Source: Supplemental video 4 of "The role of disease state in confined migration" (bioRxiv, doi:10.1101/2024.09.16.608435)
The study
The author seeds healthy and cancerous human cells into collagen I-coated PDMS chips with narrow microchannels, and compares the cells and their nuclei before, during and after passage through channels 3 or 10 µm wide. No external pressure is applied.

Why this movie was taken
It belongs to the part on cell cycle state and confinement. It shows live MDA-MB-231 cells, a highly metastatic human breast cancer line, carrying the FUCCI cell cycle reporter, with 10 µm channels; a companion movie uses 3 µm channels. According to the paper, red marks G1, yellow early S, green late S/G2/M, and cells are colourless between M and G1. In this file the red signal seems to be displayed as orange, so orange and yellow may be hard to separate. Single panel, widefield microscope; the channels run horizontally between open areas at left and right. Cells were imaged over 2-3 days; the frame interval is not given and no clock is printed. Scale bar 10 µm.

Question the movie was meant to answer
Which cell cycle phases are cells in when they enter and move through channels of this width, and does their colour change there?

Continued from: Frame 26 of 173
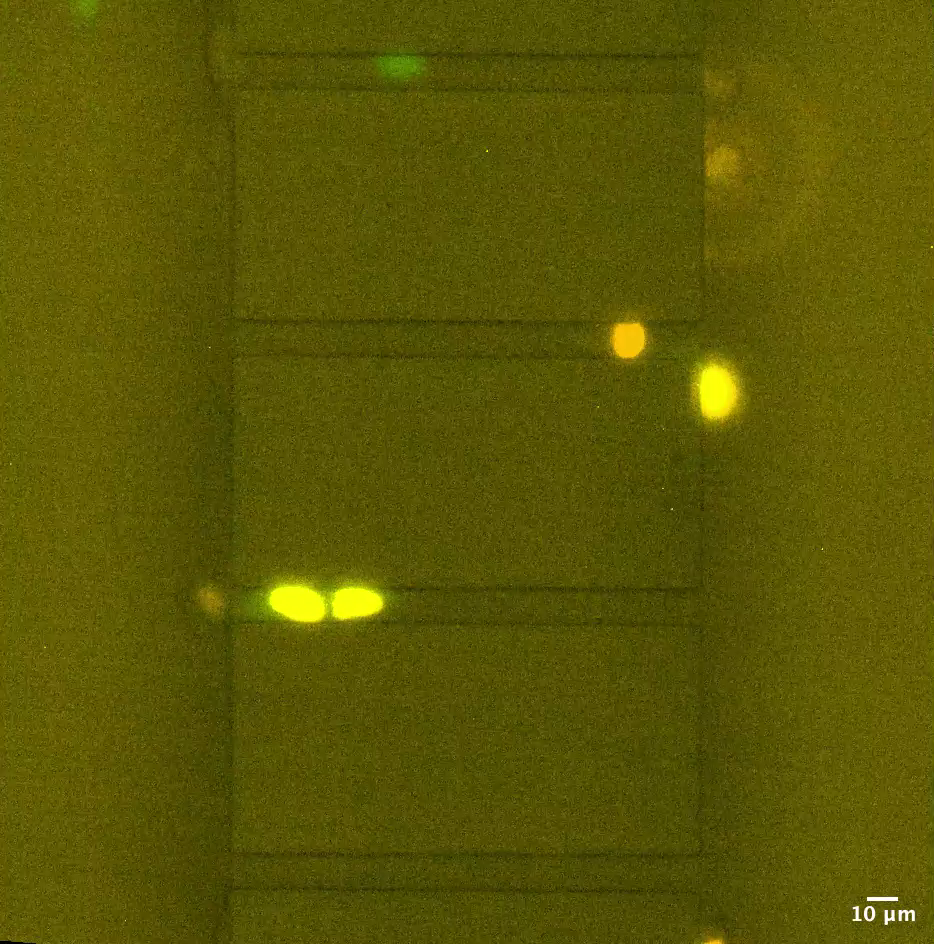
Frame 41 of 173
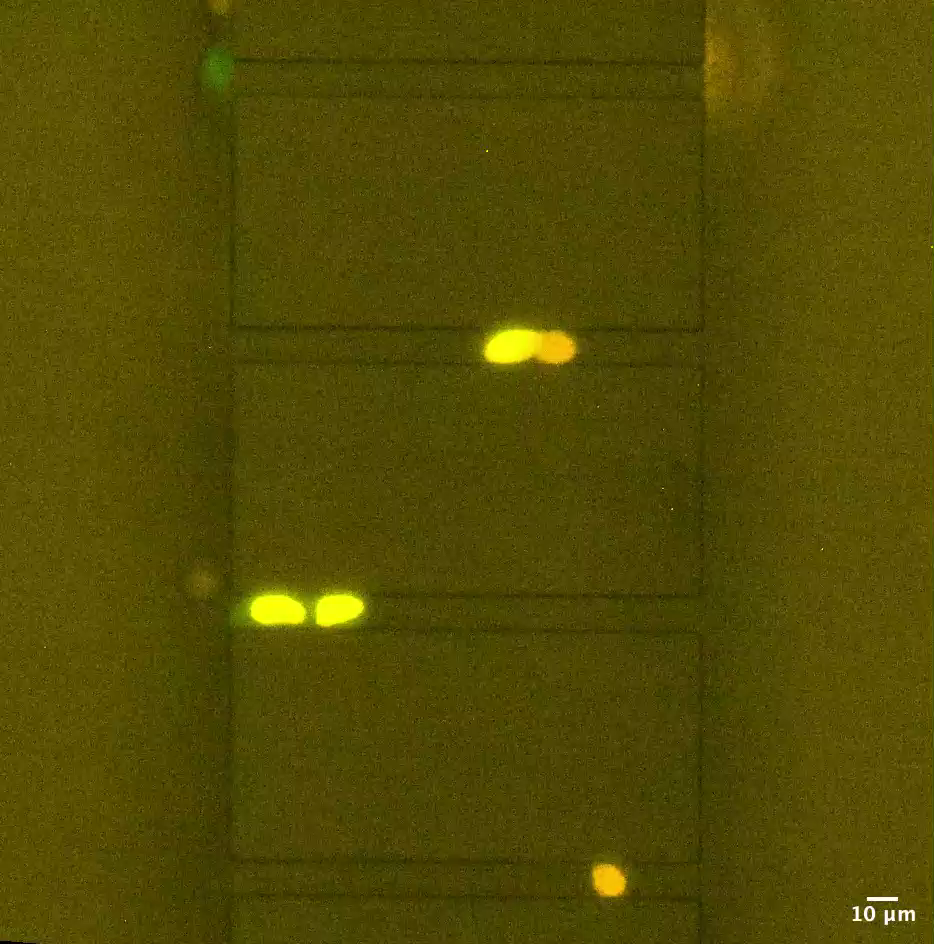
The double-positive cell finally commits to a channel, but to the middle one, not the one it first probed. It enters behind the G1 cell and then appears to overtake it. The two nuclei meet, overlap until one signal hides the other, and re-emerge in reversed order; once both are inside, the double-positive one travels about 45 µm against roughly 15 µm for the G1 one. Each spans much of the channel's width, so they probably passed one above the other, flattening or using spare height. The G1 nucleus therefore leaves usable space despite apparent sidewall contact, although an exchange of reporter states cannot be formally excluded while they overlap.

The S/G2/M cell completes its second transit with its reporter unchanged, then turns its nucleus along the outer wall. Another G1 cell enters the lowest channel, slows about 20 µm inside, then advances again. Entry thus occurs in G1, apparent early S and S/G2/M, with no clear phase switch.

The confined pair creeps about 6 µm back toward the nearer mouth.

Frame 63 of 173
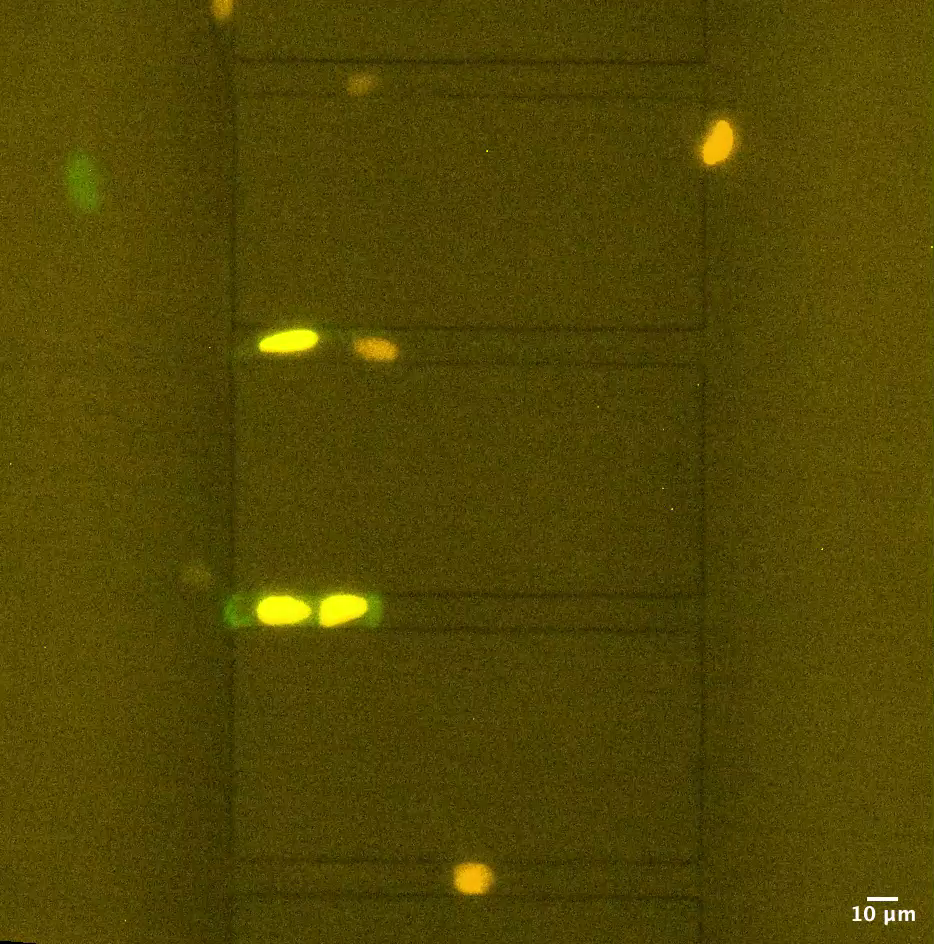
Three G1 cells and the double-positive cell now migrate in channels in the same direction, with very different persistence. A dim G1 cell enters the top channel and covers about 115 µm in the second half of the interval; its small nucleus barely touches the walls. In the lowest channel, a G1 cell advances about 45 µm, then stalls with its nucleus spanning the width. Speed therefore varies within one phase, probably with polarity and wall contact.

In the middle channel, the double-positive nucleus narrows and runs ahead; the G1 nucleus waits, then elongates and closes the gap. Its earlier block shape was not a fixed obstacle.

The nearly immobile pair lies in one faint, channel-filling body with blunt ends, suggesting a binucleate cell rather than two neighbours. If frames span the stated 2-3 days evenly, both reporters have persisted roughly 17-26 h. In other FUCCI-MDA-MB-231 cells the double-positive overlap lasts about 2 h (PMC5997297). Delayed S phase or incomplete Cdt1-reporter degradation could explain this, and overexposure may keep a fading reporter looking strong.

The round, defocused G1 cell refocuses into a compact nucleus outside the top channel and moves up to the wall, so it was alive and probably resettled.

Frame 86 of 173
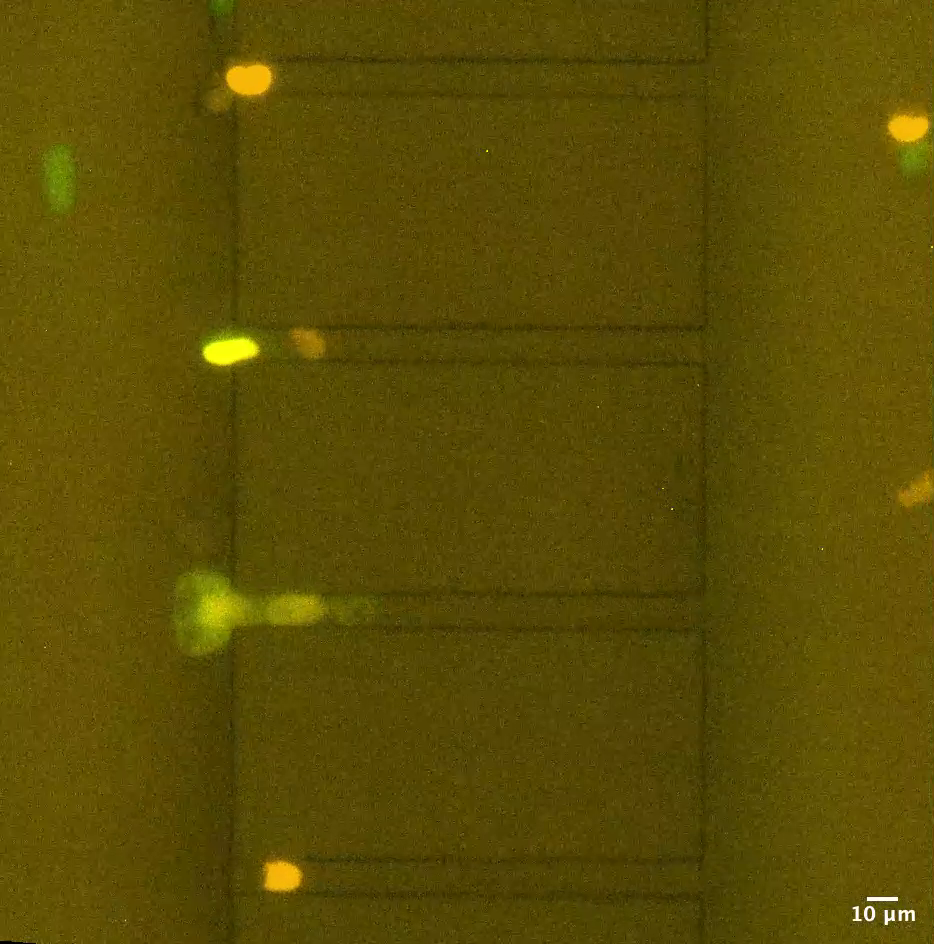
The binucleate double-positive cell loses its nuclear confinement of reporter. Its leading end bulges from the mouth into a lobed swelling that first carries mainly the Geminin reporter while both nuclei still look intact. From about frame 78 the nuclei fade and blur, the first one follows into the swelling, and the swelling grows almost 30 µm across and gains both reporters. Total signal falls as well, so reporter is probably lost from the cell and not just redistributed. Nuclear envelope rupture or dying with membrane leakage could explain this; envelope breakdown at mitosis is less likely, given persistent Cdt1 reporter and no rounding up. Defocus may add blur, so this is not a clear phase switch.

The resettled G1 cell, now bright and in focus, enters the top channel through the same mouth as the dim G1 cell and crosses nearly its full length with its reporter unchanged. The dim cell backs up about 15 µm as it enters, then moves on, is caught and exits. The lowest G1 cell resumes, moving about 60 µm with its nucleus still spanning the channel, so its stall was not a lasting block.

In the middle channel, the double-positive nucleus folds and shortens near the mouth, then elongates and begins emerging; its G1 follower advances too.

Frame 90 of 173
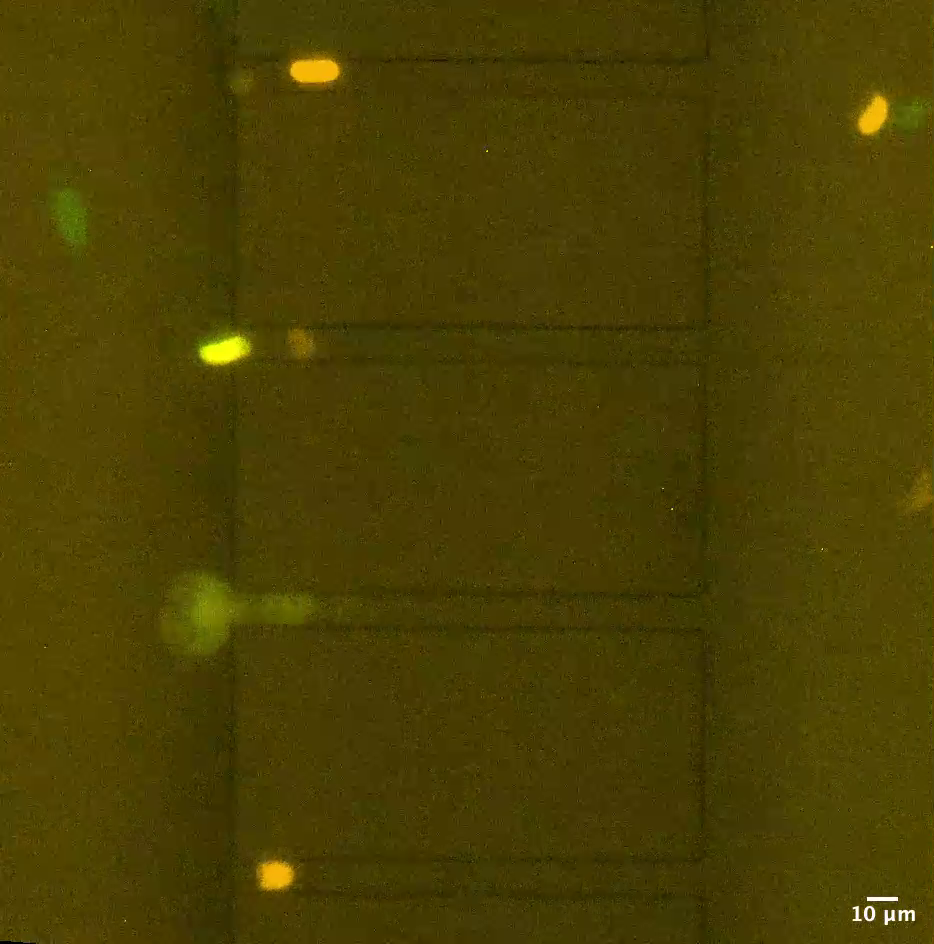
The bright G1 cell in the top channel reverses before exiting, retreating about 20 µm from the mouth in two quick steps while its notched nucleus smooths into a capsule. The dim G1 cell also shifts back from just outside to just inside the mouth, so its exit was not lasting. Contact with it may have prompted the repolarisation, since contact inhibition of locomotion does this in other cells, but a spontaneous flip is equally possible.

The binucleate double-positive cell keeps losing its contents from the nuclei: the second nucleus merges into a nearly uniform channel-filling signal, and the swelling outside expands about 5 µm. No daughters or separate chromatin masses appear, so nuclear rupture or dying still seems likelier than mitosis, and fading signal cannot be read as a phase change.

At the middle and lowest mouths, the double-positive cell and the two G1 cells creep only about 2 µm, so exiting is slow in both states. Outside, a G1 cell moves about 11 µm toward the block as its nucleus rotates. None of these clearly switches reporter.

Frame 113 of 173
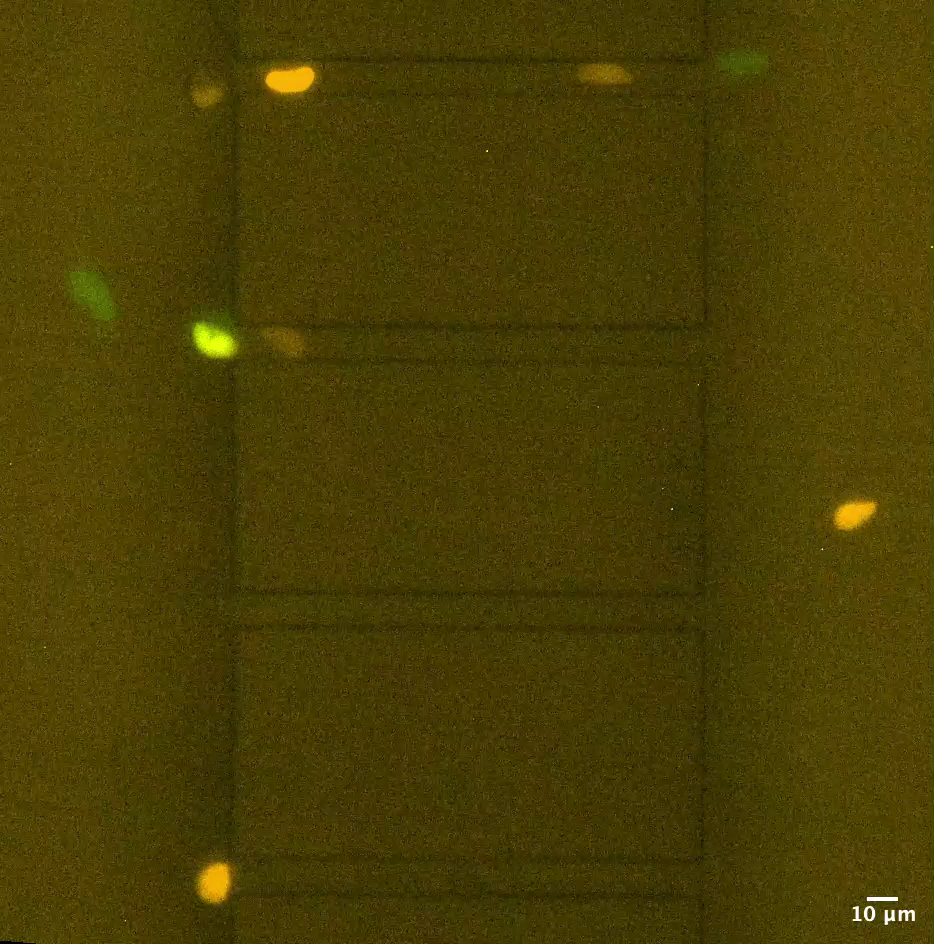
The binucleate double-positive cell has probably died by lysis. Its signal goes on fading, first along the channel and then in the swelling outside; both are faint at frame 96 and gone at frame 97, with no daughters left behind. Progressive loss of both reporters fits leakage through a failing membrane better than mitotic Geminin-reporter destruction, though the final step could be detachment of an already dead body.

The double-positive cell in the middle channel brings its nucleus essentially outside, moving only about 4 µm as it rounds. It now leans toward the Geminin reporter, and late in the interval the Cdt1 signal drops below saturation. Its rim had already moved toward Geminin before and during transit while G1 cells kept their ratio, so this looks like gradual S-phase progression, not a switch at the exit. Its G1 follower still waits inside.

The lowest G1 cell completes its exit, and its boxy nucleus relaxes to an oval along the wall.

In the top channel, the bright G1 cell retreats further, then re-advances about 27 µm and wavers near the mouth after the dim one exits. Another G1 cell comes down the far wall, enters by the far mouth and later reverses about 22 µm; an S/G2/M cell arrives behind it. Outside, a G1 cell travels about 130 µm past the middle mouth without entering.

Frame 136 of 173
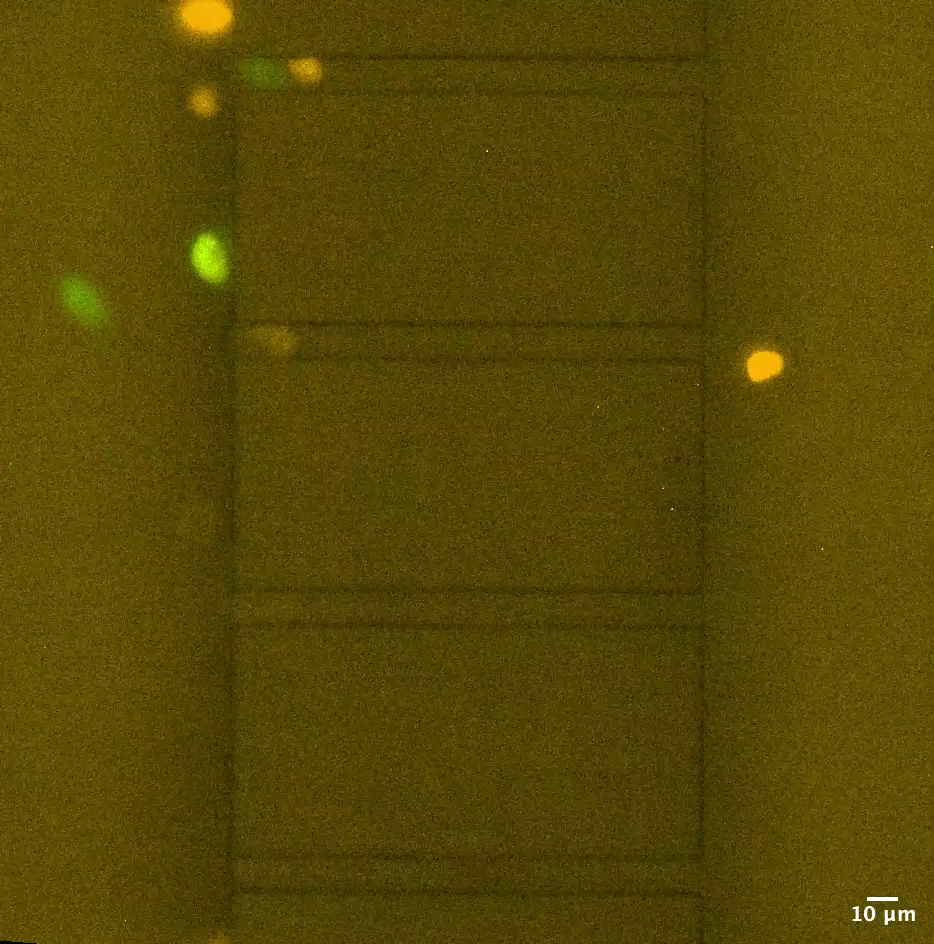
The S/G2/M cell in the top channel crosses almost its full length, roughly 160 µm, with no reporter switch and passes an oncoming G1 cell. That G1 cell had reached the mouth behind the bright G1 cell, then reversed about 20 µm. The two nuclei briefly lie side by side, each narrowed against its own wall, and separate in swapped order. Their distinct reporters make this passing clearer than the earlier overlap: even paired nuclei need not jam a 10 µm channel. The bright G1 cell backs up once more, then exits along the outer wall.

The former double-positive cell moves about 27 µm from the middle mouth in bursts and now reads mainly Geminin, with less saturation. This strengthens the case for S-phase progression, with loss of the Cdt1 reporter after exit, though ratios remain approximate. Its G1 follower barely moves although the mouth is clear, so the leader was probably not blocking it.

Across the block, a G1 cell wanders, then moves quickly toward the middle channel's far mouth without entering.

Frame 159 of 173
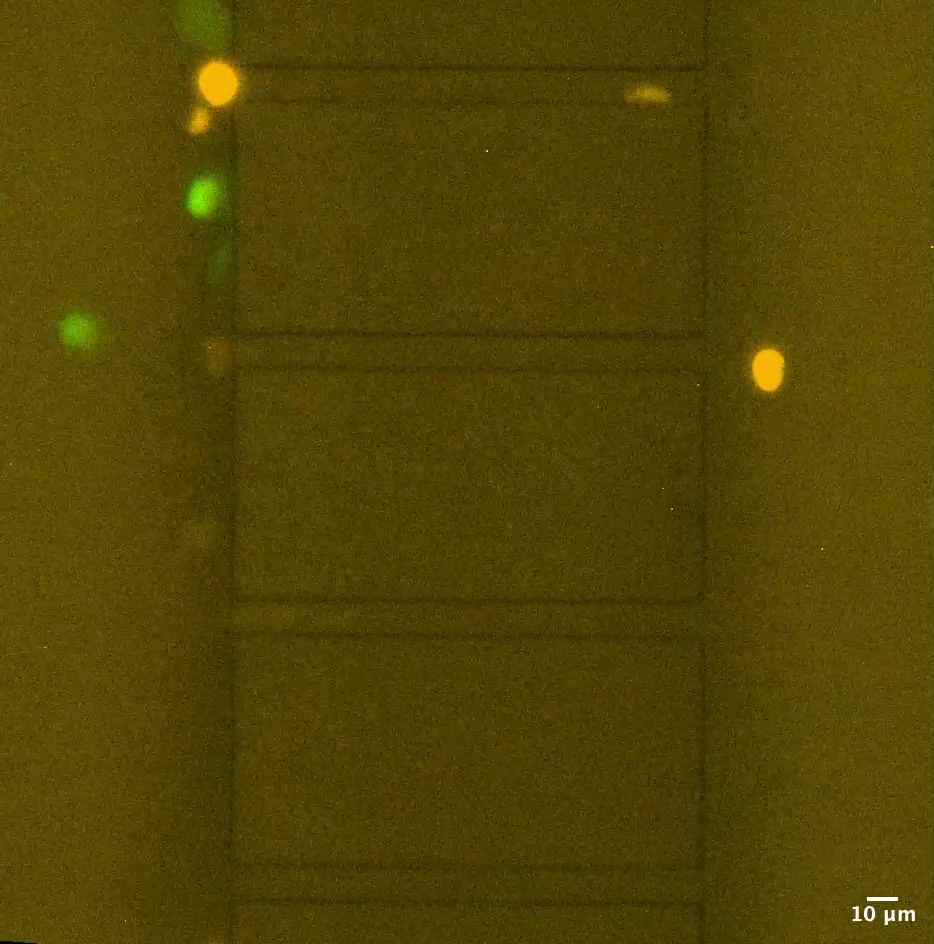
The former double-positive cell continues to lose its Cdt1 signal outside the middle channel. Its nucleus now reads almost purely Geminin, without the earlier mixed tint, so S-phase progression is now well supported. This completes a shift that was already under way before it entered and while it was inside. The Cdt1 loss itself became obvious mainly after exit, so nothing here shows that confinement caused or held back the change.

Its G1 follower finally exits, creeping about 19 µm before its nucleus turns along the wall, still in G1. In the top channel, the S/G2/M cell emerges early, follows the wall for nearly 60 µm and slips past the Geminin-bright cell without a reporter switch.

The G1 cell it had passed inside now heads for the far mouth, slowly at first, then apparently covering almost 90 µm in a late run with a slender nucleus against one wall. Stabilised front-rear polarity probably explains this burst better than any phase change. The bright G1 cell returns along the wall and settles at the entrance, while the G1 cell across the block lingers outside.

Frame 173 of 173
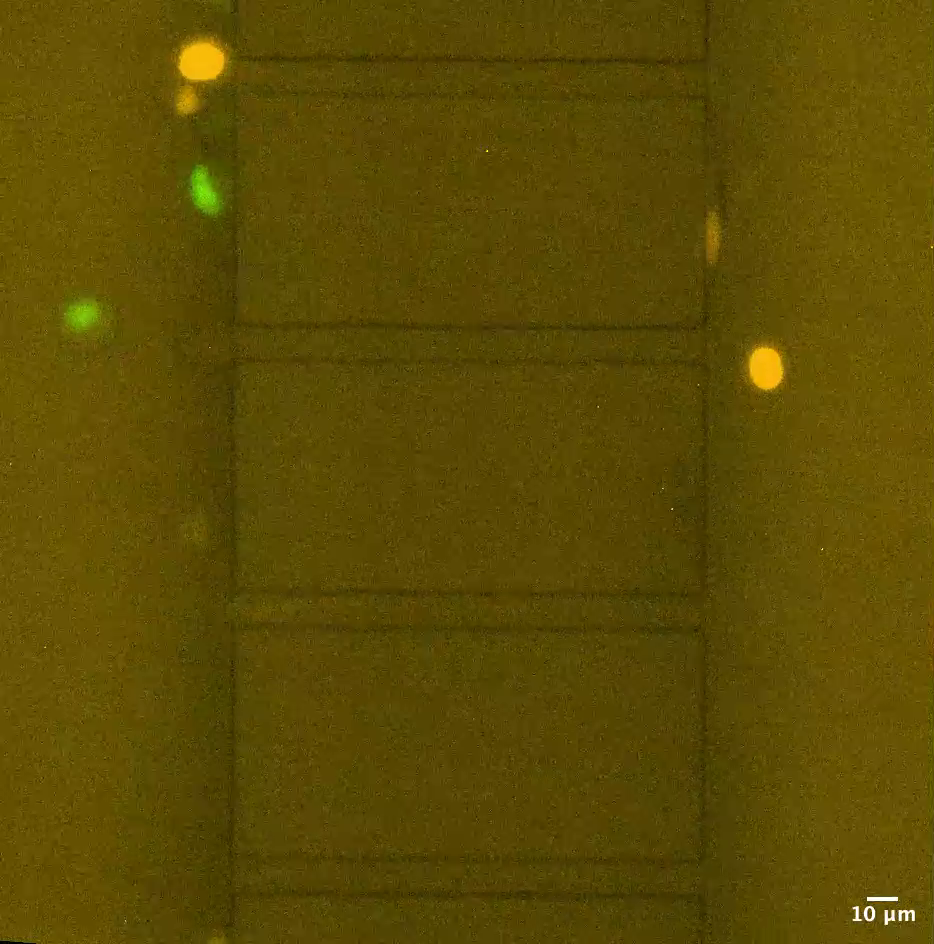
The last G1 cell in the channels lingers at the far mouth of the top one, then leaves abruptly. For about nine frames its nucleus shifts back and forth by a few micrometres 10-25 µm short of the mouth; within three frames it is outside, over 40 µm along the outer wall, thin and still in G1. Hesitation before exit probably reflects repolarisation at the corner rather than nuclear blockage, since this slender nucleus fits easily.

The Geminin-bright cell near the top channel shuttles 15-20 µm along the wall, its nucleus rounding, then bending, without dividing. The dim S/G2/M cell that had slipped past it lies on its far side at first, then between it and the top channel, so the two have probably passed one another again along the wall. The dim G1 nucleus outside the middle mouth fades in place without gaining Geminin, favouring defocus or death over S-phase entry.

No labelled nucleus remains in a channel. Cells in G1, apparent early S and S/G2/M all crossed 10 µm channels. The one convincing phase progression began before its cell entered, continued inside and was completed after exit.

